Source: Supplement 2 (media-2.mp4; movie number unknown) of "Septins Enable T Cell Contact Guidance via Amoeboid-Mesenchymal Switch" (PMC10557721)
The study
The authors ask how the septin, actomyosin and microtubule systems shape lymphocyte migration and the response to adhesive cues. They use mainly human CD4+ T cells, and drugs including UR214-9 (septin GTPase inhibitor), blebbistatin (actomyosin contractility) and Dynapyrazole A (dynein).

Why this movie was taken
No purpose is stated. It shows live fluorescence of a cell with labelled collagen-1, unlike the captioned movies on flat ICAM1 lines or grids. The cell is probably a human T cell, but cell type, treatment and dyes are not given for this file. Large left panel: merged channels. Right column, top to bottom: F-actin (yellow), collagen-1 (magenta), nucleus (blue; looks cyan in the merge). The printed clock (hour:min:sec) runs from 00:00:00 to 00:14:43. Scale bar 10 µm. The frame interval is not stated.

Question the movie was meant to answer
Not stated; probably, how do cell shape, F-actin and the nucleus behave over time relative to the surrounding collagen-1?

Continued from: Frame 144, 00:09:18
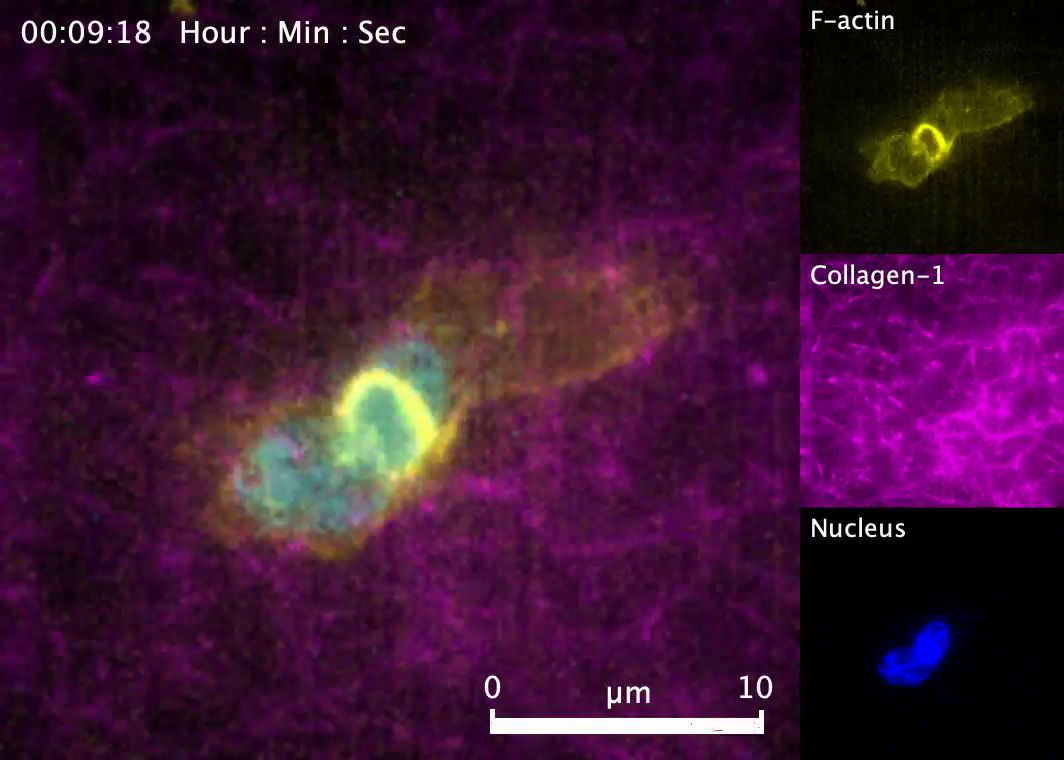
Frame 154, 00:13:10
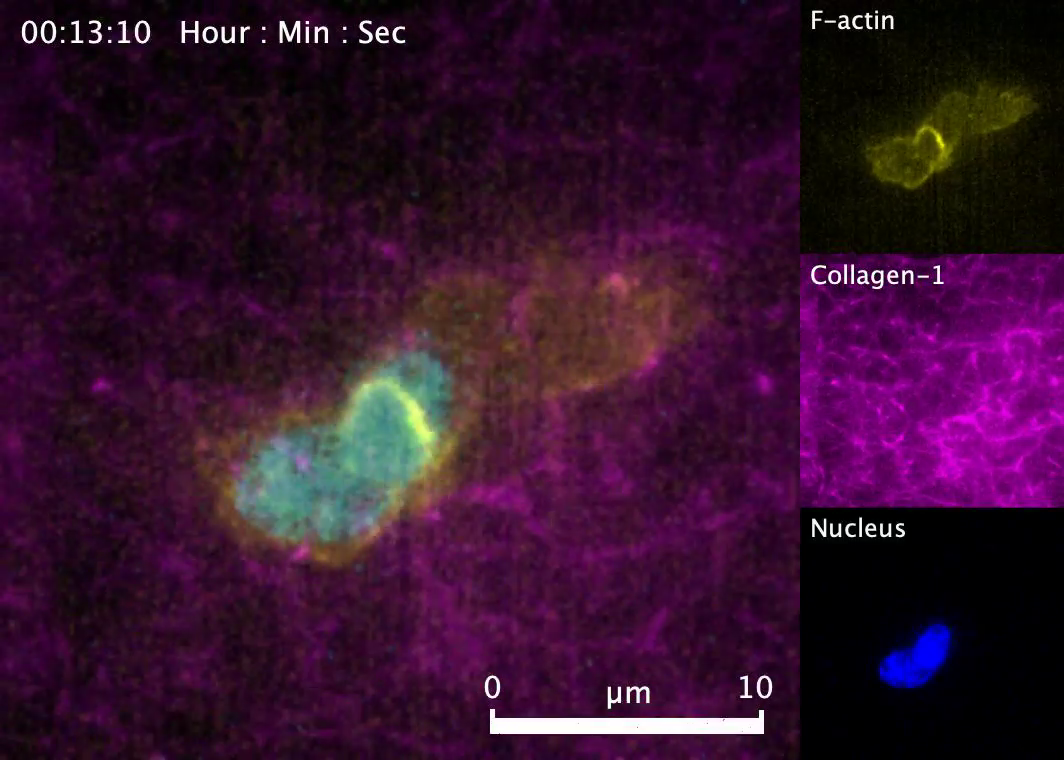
The cell switches from building its arch to dismantling it, while holding its place in the matrix. The F-actin band stays bright until about 00:10:04, then dims by 00:13:10 to about a third of its peak on the cleft-side limb and under half at the crown, while the flank keeps most of its signal. The band keeps its width and span, so filament loss probably outpaces assembly, rather than a belt contracting or loosening. Arch, nuclear rear and nearby collagen spots all shift together by about 0.3 µm, which is drift rather than migration.

The flank strand shortens toward its meeting point with the arch by 00:10:51-00:11:37, then fades, while the neighbouring arch limb persists. This weakens my last note's suggestion that the two cortical layers join; they may simply overlap in depth.

Around the lobe, the ragged F-actin fringe dims as the rest of the cell does, but it still reaches about 2 µm ahead of the leading edge at 00:13:10, roughly half a micrometre less than at its widest. The cell therefore keeps most of this protrusion while assembling less actin in it, and the nucleus does not follow it in.

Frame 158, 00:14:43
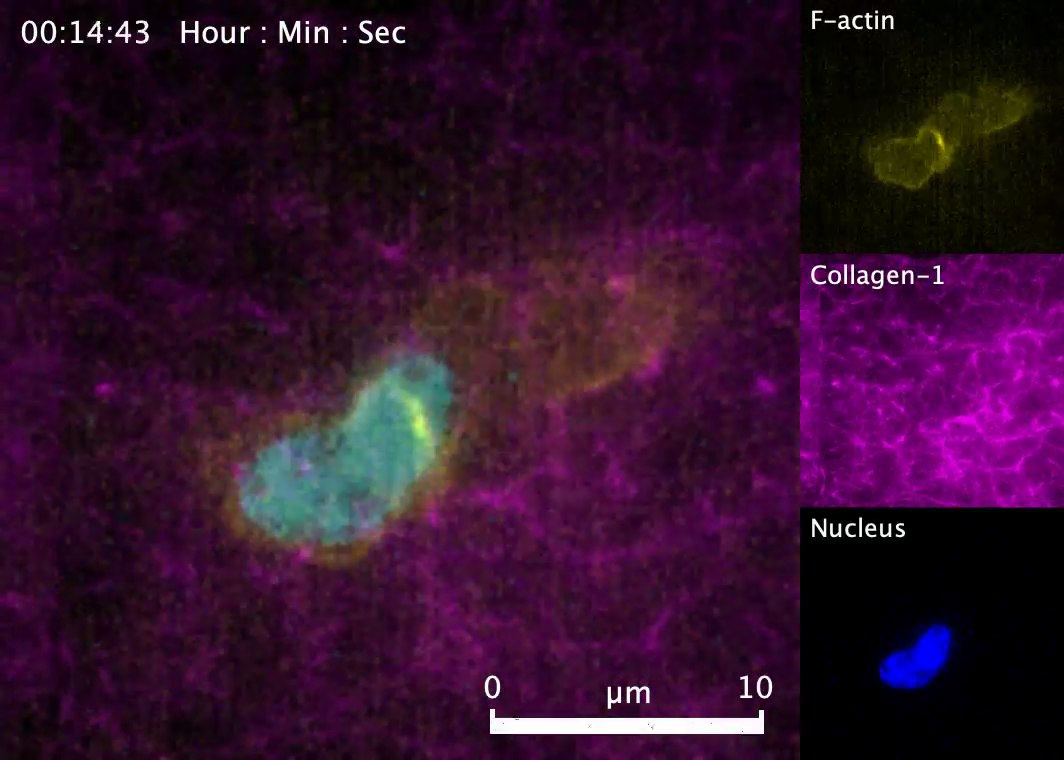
This is the same replayed ending. The cell loses the rest of its arch's cleft-side limb and crown, while the nuclear crease they covered persists. A thin F-actin line still runs down the cleft side at 00:13:57, at about a fifth of its peak. By 00:14:43 little is left there or at the crown, and the streak about 2 µm long on the flank still holds about half its peak.

Limb and crown therefore fade within about 46 s of each other, and the real contrast is between them and the flank. Actin is probably being lost along the part of the arch nearest the cleft and kept where the arch meets the nuclear flank, perhaps because contact with the matrix or with the side cortex lasts longer there.

The narrow dip in the nuclear signal beneath the arch is nearly as deep at 00:14:43 as before, although losing its F-actin outline makes it harder to see. The fold is thus probably kept by nuclear stiffness or by the collagen around it, rather than by the arch alone. The nuclear rear and lobe tip hardly move relative to nearby collagen, so the cell ends still stalled.

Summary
A cell, probably a human T cell, remodels its cortex and nucleus within collagen-1 without clearly migrating. In such matrices, T cells generally combine actin protrusion with actomyosin squeezing to move a stiff nucleus through gaps; human killer T cells slow down in dense, fine-pored collagen (PMC8416057). Here the nucleus starts 12-13 µm long, with a spur reaching into the F-actin-rich tail. By 00:00:46 an F-actin arc just under 3 µm wide lies across it and a faint rim stands about 2 µm beyond the nuclear lobe. The arc keeps its place in the collagen to the end, while the nucleus slides past it: rear and lobe move together until about 00:04:39, then the lobe stops and the rear keeps coming until 00:06:58. The arc nearly closes into a ring about then, so closure did not start the shift. It reopens by 00:08:31 into an arch, as F-actin rises across the whole cell to a peak around 00:09:18-00:10:51. The arch then dims without narrowing, leaving a flank streak at 00:14:43. A fringe ahead of the lobe dims but remains, and the tail stays extended, so the cell never established one dominant front and a retracting rear.

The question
The movie partly answers the probable question. Relative to the collagen, from 00:00:00 to 00:14:43 the nuclear rear moves roughly 3.5-4 µm toward the lobe, the lobe tip gains only about 1 µm, and the tail tip returns to within a few tenths of a micrometre of its start. Frames from 00:00:46 to 00:10:04 show arc, ring and arch forming at one fixed site; 00:11:37-00:14:43 show the loss. How collagen causes this remains unresolved. Gaps of 2-4 µm, a fibre across the lobe and another at a notch in the tail make confinement plausible, but no fibre loop matches the ring and no fibre recoils. The steady 1.2 µm drift can be removed and the fibres stay resolved, but depth is not recorded. One cell, with no stated treatment or control, cannot test septins, myosin or dynein.

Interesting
1. A transient F-actin arch lies over the nucleus, fixed relative to the matrix while the nucleus slides beneath it. Dendritic cells gather F-actin around the nucleus inside constrictions (PMC4796365) and form a central actin pool that pushes narrow gaps wider (PMC12307229); cortex folded at a contact is another possibility. Its fixed position is well supported, its identity uncertain. Fast 3D imaging with membrane, myosin and septin markers, with and without UR214-9 or blebbistatin, could distinguish these.

2. The nucleus enters a pocket already lined by F-actin, then shortens from its rear without cell advance. Rear compression, elastic recoil or tilt could explain this. The tail slims from nearly 5 to about 3.5 µm as the rear comes in, then widens again, which fits transient squeezing. I am confident in the shorter outline, not in the force. Volumetric imaging with a lamin marker and acute myosin inhibition would test it.

3. The nucleus keeps a crease under the arch after most of that F-actin is lost, and the tail is notched where a collagen fibre crosses. Nuclei can indent around single collagen fibres (PMC9376816), so the matrix may hold these shapes. I am moderately confident in the shapes, with low confidence in the cause. Laser-cutting the adjacent fibres, with septin imaging, could test whether crease and notch relax.

